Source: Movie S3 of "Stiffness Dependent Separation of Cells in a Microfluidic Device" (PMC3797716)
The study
The authors flow cells through a PDMS microchannel whose top wall carries a periodic row of rigid diagonal ridges, set at 45 degrees to the channel axis. They ask how mechanical stiffness affects the path a cell takes. Cells are filmed with a high-speed camera on an inverted microscope.

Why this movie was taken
Most experiments use cells of similar size; this one uses two cell types that differ in both size and stiffness, HeyA8 (a human epithelial cancer line) and red blood cells from healthy donors. The gap between the ridges and the channel floor is 10 µm. The view is a single greyscale panel; the slanted bands are the ridges. No fluorescence colour is visible, although the methods mention dyes for this cell pair. The plain cyan area and the controls at right belong to the playback software, whose clock reads in µs. Filmed at 800 frames per second; the clock advances about 151 ms from first to last frame. No scale bar; flow direction is not stated.

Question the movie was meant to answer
What paths do the two cell types take through the ridged channel?

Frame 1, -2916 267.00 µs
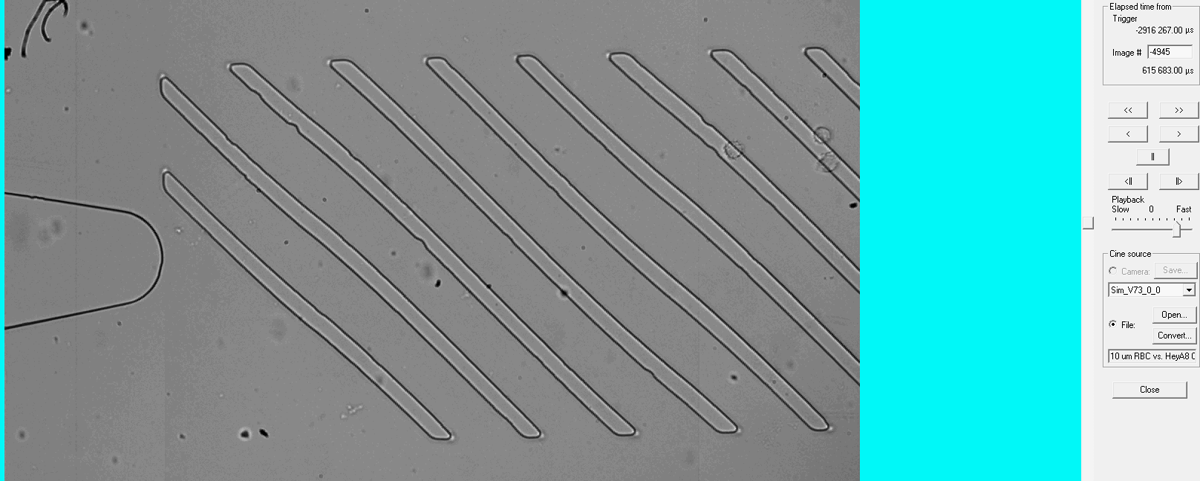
This system is a passive mechanical sorter: the flow pushes suspended cells against diagonal ridges that leave only a 10 µm gap above the channel floor. From other work, HeyA8 cells in suspension are nucleated spheres usually wider than 10 µm, so they must flatten to pass. Their actin cortex, cytoplasm and nucleus resist that flattening, and the elastic push-back has a component perpendicular to the ridge that can deflect a cell along it. HeyA8 cells are soft for epithelial cells, about 0.5 kPa when adherent (PMC3464294), so the push-back may be modest. Red blood cells lack a nucleus and are discs about 8 µm across and 2 µm thick, bounded by a flexible spectrin-supported membrane. They should slip through with little compression, steered mainly by local flow, including the sideways currents that slanted ridges create. Because size and stiffness differ together here, any separation cannot be credited to stiffness alone.

At this moment three large, round cells, probably HeyA8 by size and shape, lie among the ridges farthest from the rounded channel divider. Two sit on ridges; the third is smeared by motion at a ridge's downstream edge, so it is probably being released. A very faint bent streak well to the side of them may be a red blood cell in fast motion; the sharp dark specks could be debris. If the divider splits the outlets, the cells are probably travelling toward it, but one frame cannot show direction or deflection.

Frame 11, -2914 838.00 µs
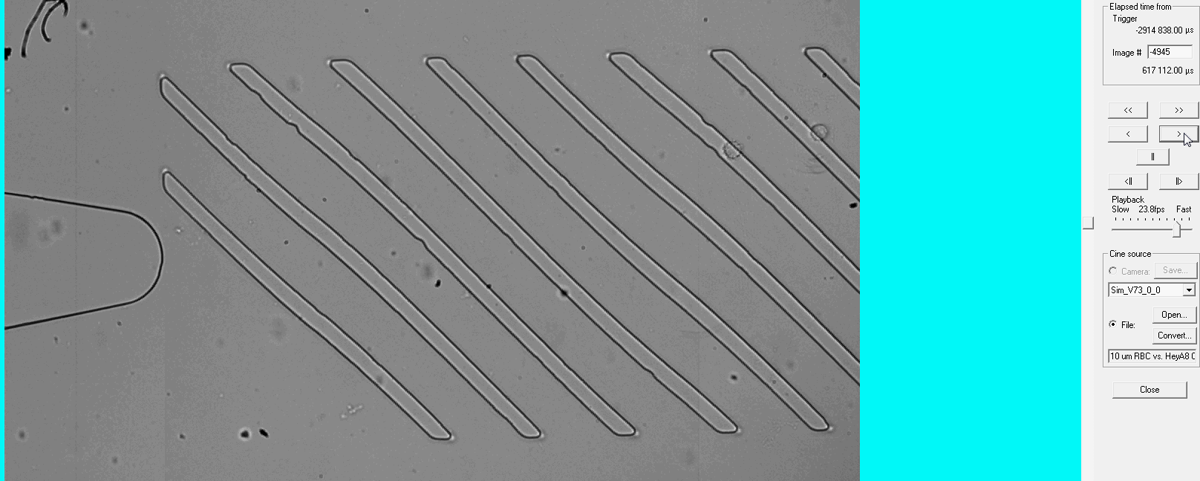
One probable HeyA8 cell is released while two stay braked. Over about 1.4 ms the third cell, already smeared at its downstream edge, leaves its ridge and becomes a multi-line blur in the open space toward the divider. Once no longer pinned in the 10 µm gap it is carried at a speed that the two held cells do not approach. This gives the flow direction: toward the divider.

The two held cells barely move and stay round. The one nearer the divider holds its place almost exactly, while the other shifts a small fraction of its diameter toward the divider and the divider-side ridge end. That would fit a cell pressed into the gap, with drag pushing it forward and its cortex and nucleus resisting compression, so that it slides obliquely. The shift is too small to establish deflection, and secondary flow along the ridge could produce it too.

A faint bent streak, probably a red blood cell, advances about one ridge spacing in the same 1.4 ms, well to the side of the large cells. If the link is right, it crosses a ridge without arrest.

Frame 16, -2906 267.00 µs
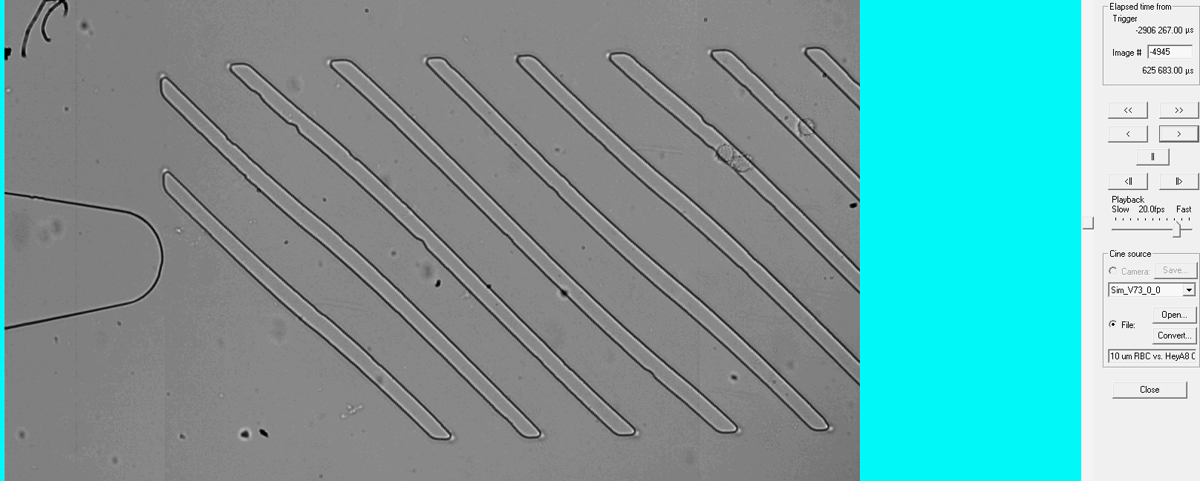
The ridges are now braking the large cells while the flow carries smaller ones past. The released HeyA8 cell, still blurred by speed, nearly stops within about 3.6 ms at the next ridge, beside the cell already held there. This supports the constriction itself as the brake: squeezing into 10 µm probably takes up much of the drag through cortical and nuclear deformation.

The held cells creep differently. The pair moves almost axially across its ridge with a tilt toward the ridge perpendicular, perhaps aided by the newcomer's push or partial blocking of flow. The cell at the next ridge upstream advances less than a diameter onto its ridge and shifts slightly toward the divider-side end at the same time. That is the direction elastic deflection at entry predicts, but the path lies closer to the channel axis than to the ridge, and sideways flow remains possible.

Faint streaks advance roughly one ridge spacing or more per recorded step, nearly along the channel axis. They are probably red blood cells, small and deformable enough to pass with little compression, though identity is inferred and links between successive streaks are tentative.

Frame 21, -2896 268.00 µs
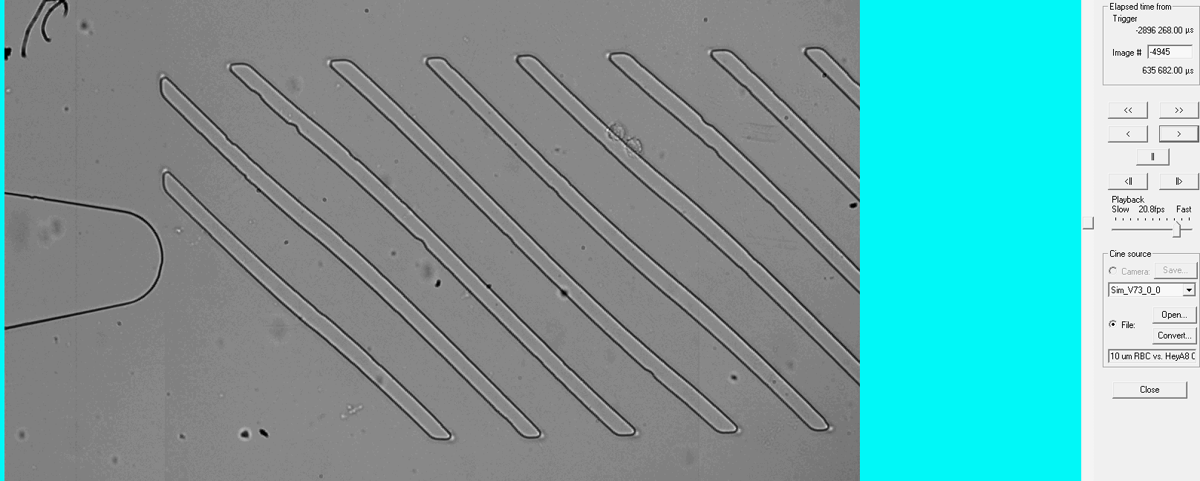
The large cells, probably HeyA8, now show a squeeze-and-release cycle. Each creeps less than a diameter across its ridge over several milliseconds, then springs free and covers the open space beyond within about 2 to 4 ms. The pair has crossed one ridge and is braked again at the next, both cells round, so the deformation is probably largely elastic and quickly recovered. The upstream single cell has just been released too, blurred by speed in the space where the pair recently passed.

During the squeeze this single cell and the pair move mainly along the channel axis, tilting some 10 to 25 degrees toward the ridge perpendicular, as flow turning across the gap would carry them. The pair then shifts more than a diameter toward the divider-side ridge end between leaving one ridge and settling at the next. This timing favours sideways flow between ridges, though elastic push-back on entry could contribute. The newcomer started moving first, so dwell probably varies with size or stiffness.

Faint streaks, probably red blood cells, still run nearly axially with no visible stop. One enters the outlet on the large cells' side, so that outlet is not closed to small cells.

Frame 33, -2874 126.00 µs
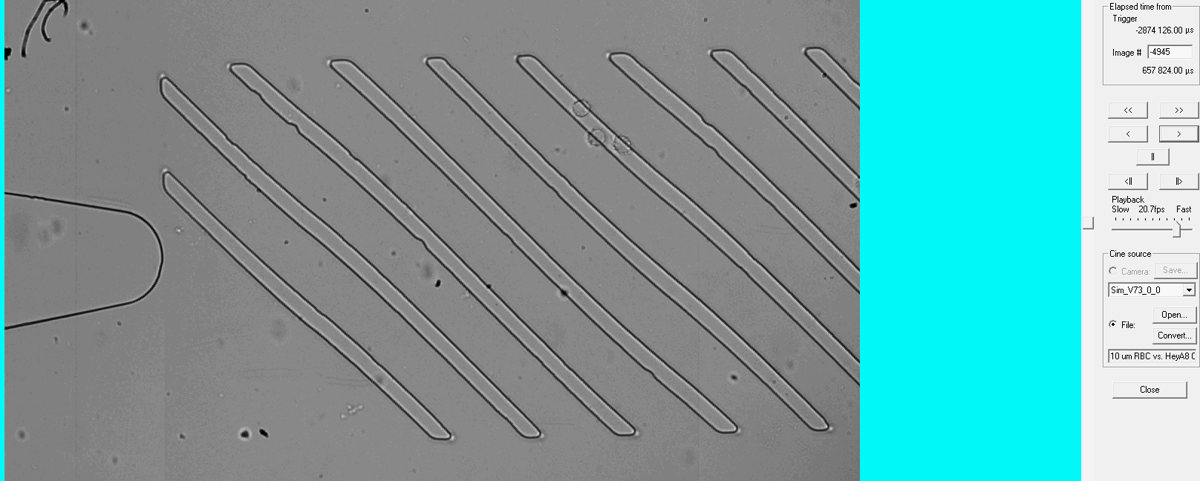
The probable HeyA8 cells repeat the squeeze-and-release cycle, but each on its own timetable. The single cell is caught at the next ridge, creeps across it for roughly 11 to 13 ms, and then springs free. Within about 4 ms of being seen in motion it is braked again beside the pair, nearer the ridge end on the divider side. Most of this sideways gain, more than a diameter, comes in the open space; during the squeeze the cell drifts slightly the other way. This strengthens the case for flow between ridges, without excluding elastic push-back at entry.

The pair stays on its ridge for over 22 ms. Its leading cell reaches the downstream edge while its partner lags, so they are probably not firmly attached. The slower crossing may reflect size, stiffness or shared drag. Cells look smoother late in crossing, perhaps from flattening, though focus could do this.

Faint streaks, probably red blood cells, still pass nearly axially without visible arrest. A strong one travels well to the side of the large cells and enters the outlet on that far side. Others, nearer the channel middle, slip past the divider's edge into the large cells' side. A small cell's outlet so far seems to follow from the lane it travels in.

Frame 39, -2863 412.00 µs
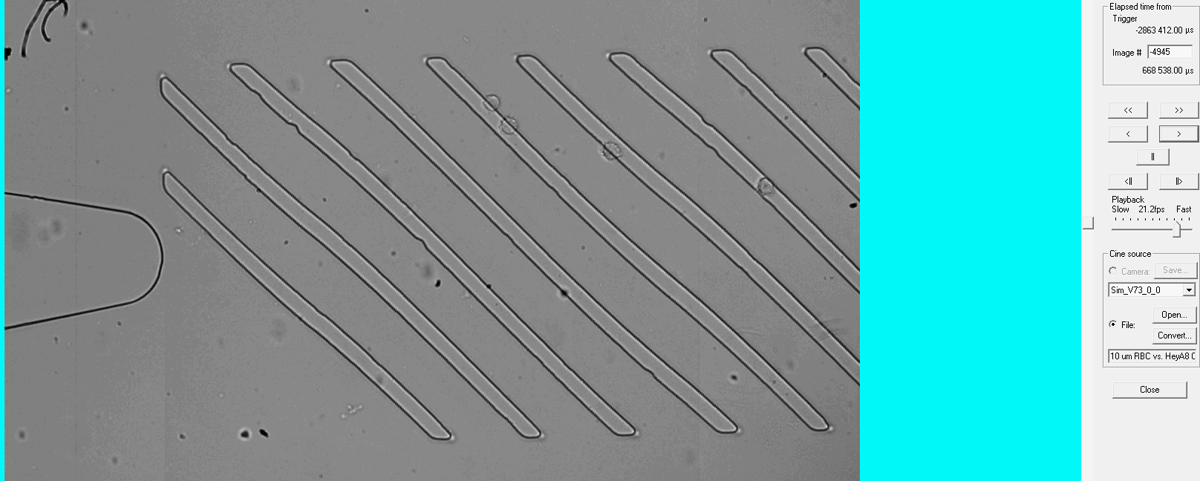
The probable HeyA8 cells are separating because each takes its own time to squeeze through. The pair breaks up here: its leader springs free and is braked at the next ridge within about 6 ms, and the single cell follows some 5 ms later and stops beside it. The trailing partner only creeps and has now spent over 32 ms on its ridge. It is still slow on its own, so shared drag cannot be the whole cause. A fourth large cell clears its ridge about 6 ms after appearing and is caught at the next. The laggard looks broader, so it may be larger or flatter under the ridge; stiffness cannot be read from this.

The squeezed cells drift some 25 to 30 degrees off the channel axis toward the ridge perpendicular, probably because flow through the gap turns that way. The leader and single cell then shift toward the ridge ends on the divider side, mostly in the open space, as before.

Faint streaks, probably red blood cells, run near-axially with no visible stop, most of them well to the side of the first three large cells. One still enters the outlet on the large cells' side, close to the divider.

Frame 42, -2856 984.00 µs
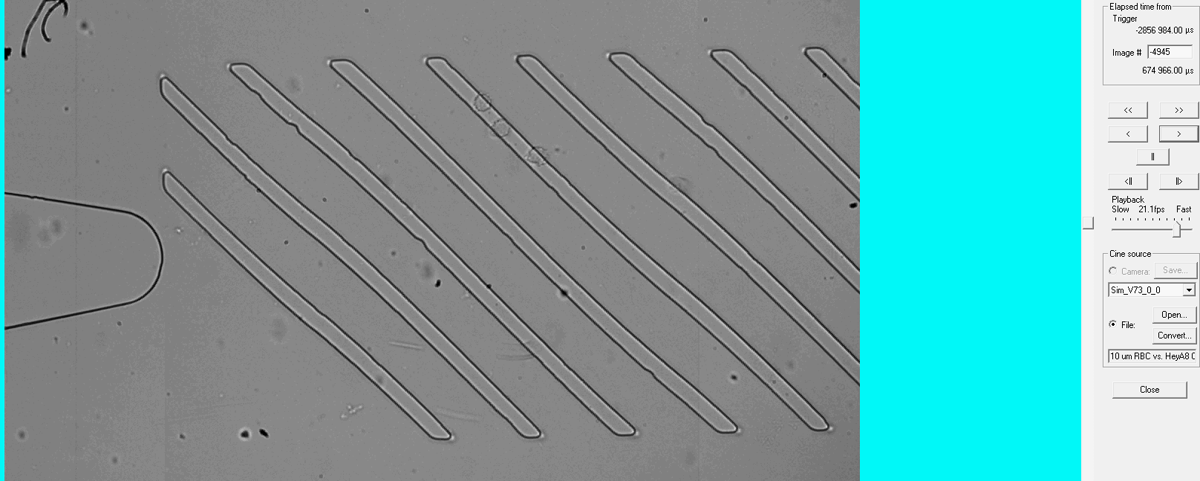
The probable HeyA8 cells keep cycling between squeeze and release, and dwell time looks like a property of each cell. The laggard at last springs free and within about 2 ms of being seen moving is braked at the next ridge, beside its former partners, which have only crept. The fourth cell clears a ridge quickly, as it did before: it creeps to the downstream edge, then in about 2 ms reaches the next ridge, still blurred by speed. That repeated short dwell probably reflects smaller size or lower stiffness, though local flow also differs.

Both hops run nearly along the channel axis, but their result differs. The fourth cell's hop cancels its drift toward the ridge perpendicular, leaving almost no net shift. The laggard's hop does not, so it arrives about two-thirds of a diameter farther from the divider-side ridge ends than it was on the previous ridge. Large cells are therefore not always carried toward those ends; flow across the gap can win when nothing restores the loss.

Two faint streaks, probably red blood cells, cover a ridge spacing or slightly more every 2 ms without stopping, drifting slightly away from the large cells' side. This suggests they follow secondary flow with little compression.

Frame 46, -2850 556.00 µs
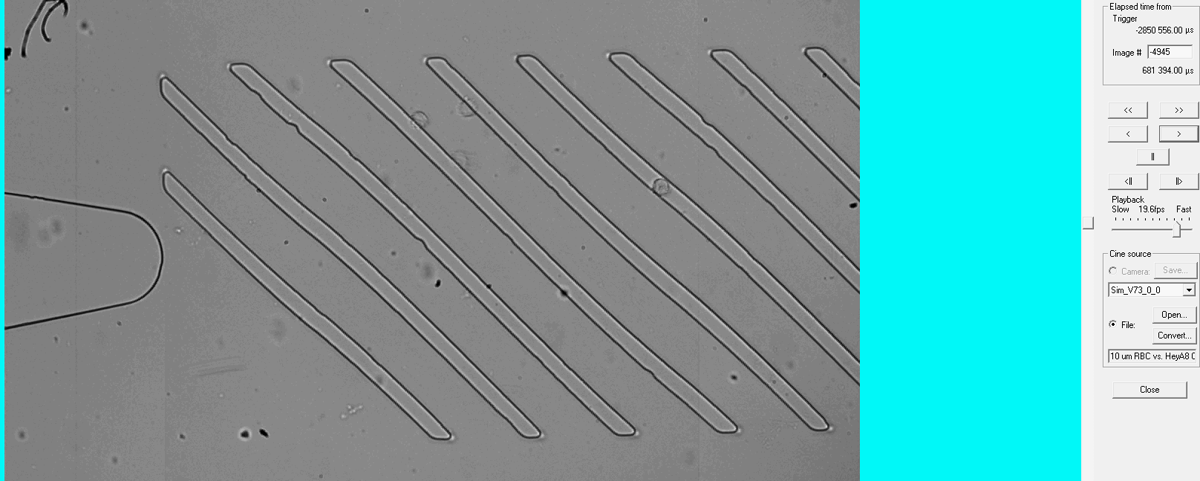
The probable HeyA8 cells keep releasing one at a time. Of the three on the shared ridge, the middle one springs free and is braked near the next ridge within about 4 ms. The one farthest from the divider-side ridge end follows almost at once, still blurred between ridges, while the third only creeps to the downstream edge. Release probably depends on how far each cell has squeezed through, not on its neighbours.

The fourth cell stops and is still mid-ridge after 5 ms, creeping no faster than the others, which weakens my claim that it has a consistently short dwell.

Creep again tilts some 20 to 30 degrees from the channel axis toward the ridge perpendicular, as flow turning across the gap would carry a cell. The middle cell's hop brings it most of a diameter toward the divider-side ridge ends, from elastic push-back, flow between ridges, or both.

One faint streak, probably a red blood cell, has passed the last ridge without visible arrest, on the opposite side of the divider's midline from the large cells. That fits separation by path, though no large cell has reached an outlet.

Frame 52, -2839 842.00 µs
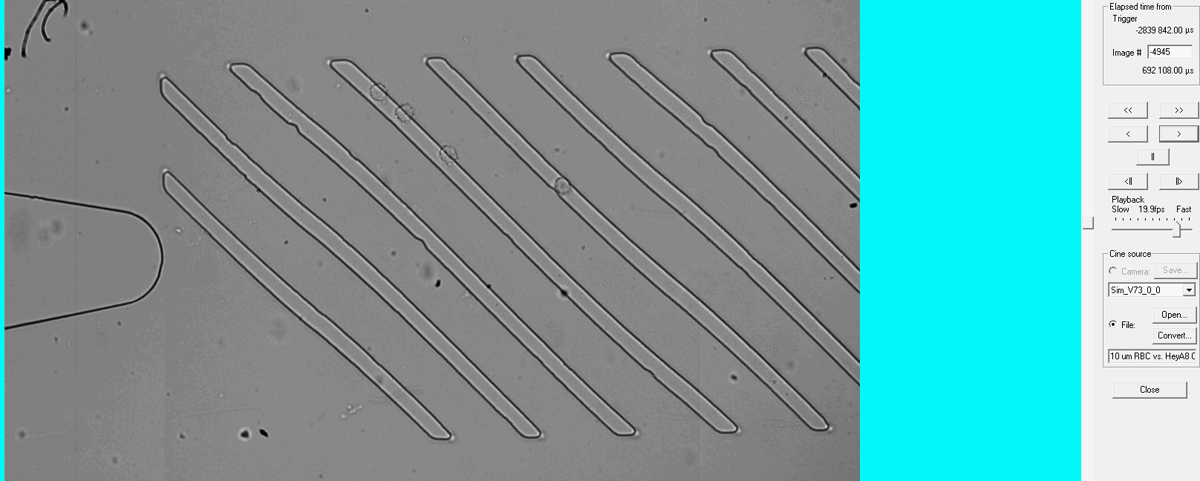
The probable HeyA8 cells have regrouped because each is braked by the same ridge. The last of the three springs free and is stopped within about 4 ms, nearest the divider-side ridge end. All three then creep nearly axially for over 7 ms without releasing.

The fourth cell, alone upstream, is released after roughly 9 to 11 ms and reaches its next ridge about 2 to 4 ms later, so its short dwell was not a fixed property. It drifts slightly perpendicular to the ridge while squeezing, and its hop only recovers that drift, leaving almost no net lateral shift. It looks smoother before release and granular once caught again, probably from reversible flattening, though focus remains possible.

The streak that had cleared the last ridge, probably a red blood cell, enters the outlet opposite the large cells' side. Another faint streak crosses about one ridge spacing in 1.4 ms much nearer the fourth cell's path, slightly on the large cells' side of the divider midline. Slow local flow alone therefore probably does not explain the large cells' arrest, and the paths are not cleanly separated upstream.

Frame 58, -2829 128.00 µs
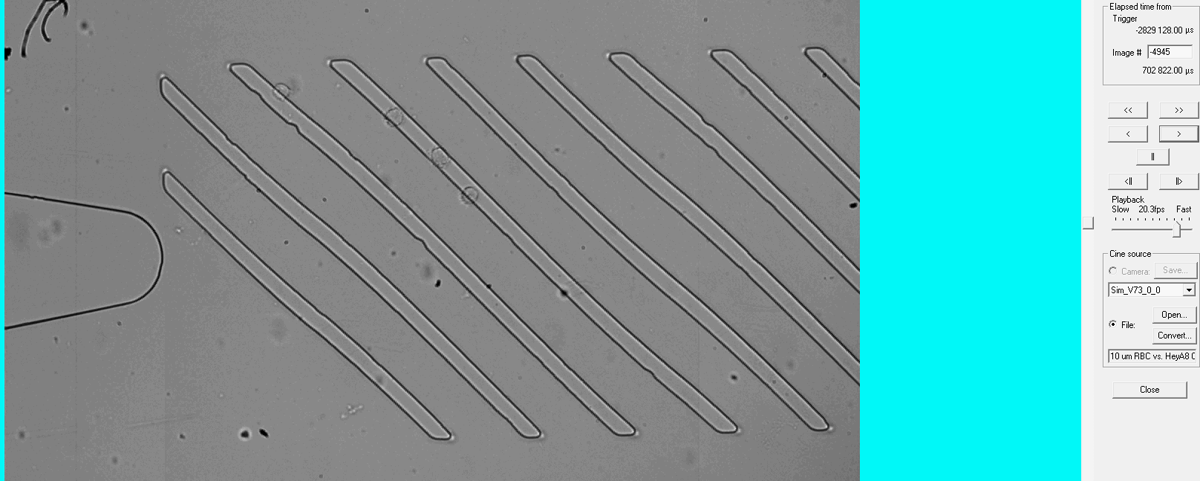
The probable HeyA8 cells change order because arriving first at a ridge does not mean leaving first. The cell nearest the divider-side ridge end reached the shared ridge last, yet it escapes first while the other two only creep. It becomes smoother at the downstream edge, springs free, and is braked at the next ridge within about 2 ms of being seen in motion. Unequal size, stiffness or local flow could each explain its earlier release.

The fourth cell is released too and stops beside the remaining two within about 4 ms of leaving its edge, again with visible internal texture.

The escaping cell drifts slightly toward the ridge perpendicular while squeezing, then its hop cancels that drift. The fourth moves almost axially, with a slight shift away from the divider-side ends. Neither gains lateral distance toward those ends, so my earlier hop shift in that direction is not consistent.

A faint streak, probably a red blood cell, passes close beside the fourth cell and crosses about one ridge spacing in 1.4 ms without arrest. It and one just ahead of it appear to enter the outlet on the large cells' side, while others enter the opposite one. Here the cell types clearly differ in transit, but small cells reach both outlets.

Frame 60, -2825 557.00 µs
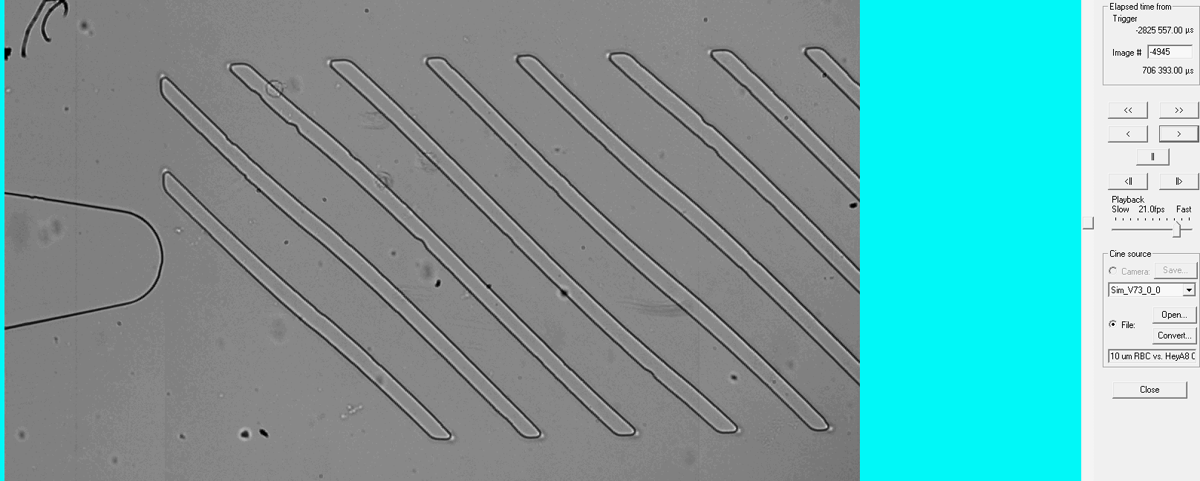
The probable HeyA8 cells again leave the shared ridge out of arrival order. The fourth cell, the last to arrive, springs free first after only a brief stop. About 2 ms later it is caught at the next ridge, granular again. The two that arrived before it have squeezed for at least 18 ms, and both then escape together, blurred just past the downstream edge. Its quick exit probably reflects smaller size or lower stiffness, though its dwell was longer upstream, so local gap flow or cell orientation may matter too.

The fourth cell's hop carries it most of a diameter toward the divider-side ridge ends, so the missing shift I noted last time was not general. The leading cell, still early in its squeeze, creeps slightly the same way, which would fit elastic push-back but is very small.

A faint streak, probably one or more red blood cells, crosses more than a ridge spacing in 2 ms without stopping, drifting the opposite way. That supports divergent paths, if the identities hold.

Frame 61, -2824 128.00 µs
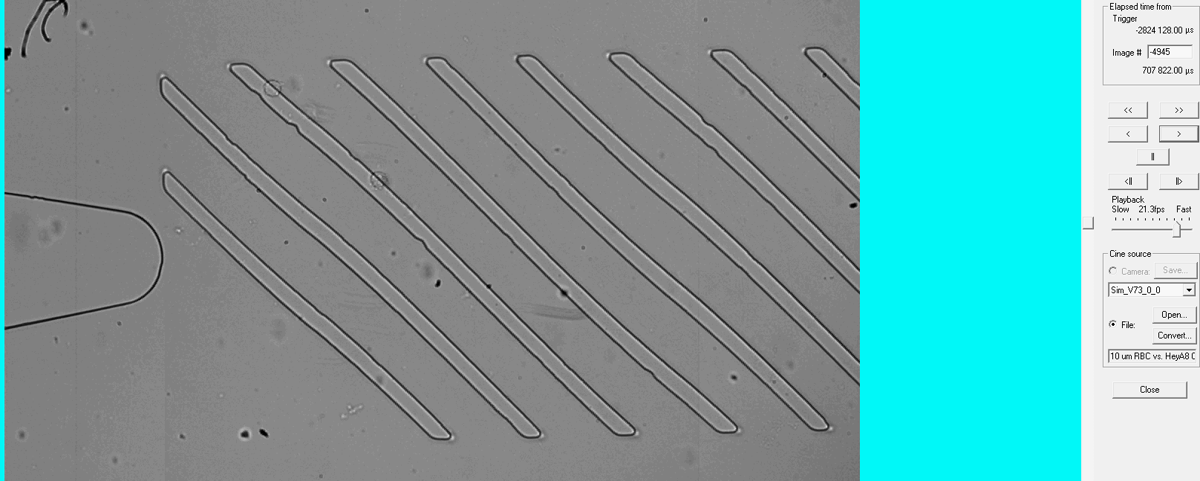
The ridge holds the probable HeyA8 cells at different stages of the squeeze while the flow carries smaller cells on. The fourth cell, just caught, creeps about a third of its diameter almost axially onto its ridge. Its outline is sharper and its interior less granular, probably because it is flattening as it enters the 10 µm gap, though focus could contribute. The leading cell barely moves on the same ridge, so two cells under similar drive still advance at different rates, from unequal size, stiffness or local flow.

Both cells just released are now in their fast hops, each a multi-line blur in the open space beyond the ridge they left. The granular one is ahead, nearer the divider-side ridge ends; the other is fainter and has only begun to cross.

A streak, probably one or more red blood cells, covers about one ridge spacing in 1.4 ms, over ten times the fourth cell's advance, drifting slightly away from the large cells' side. That fits passage with little compression, steered by secondary flow.

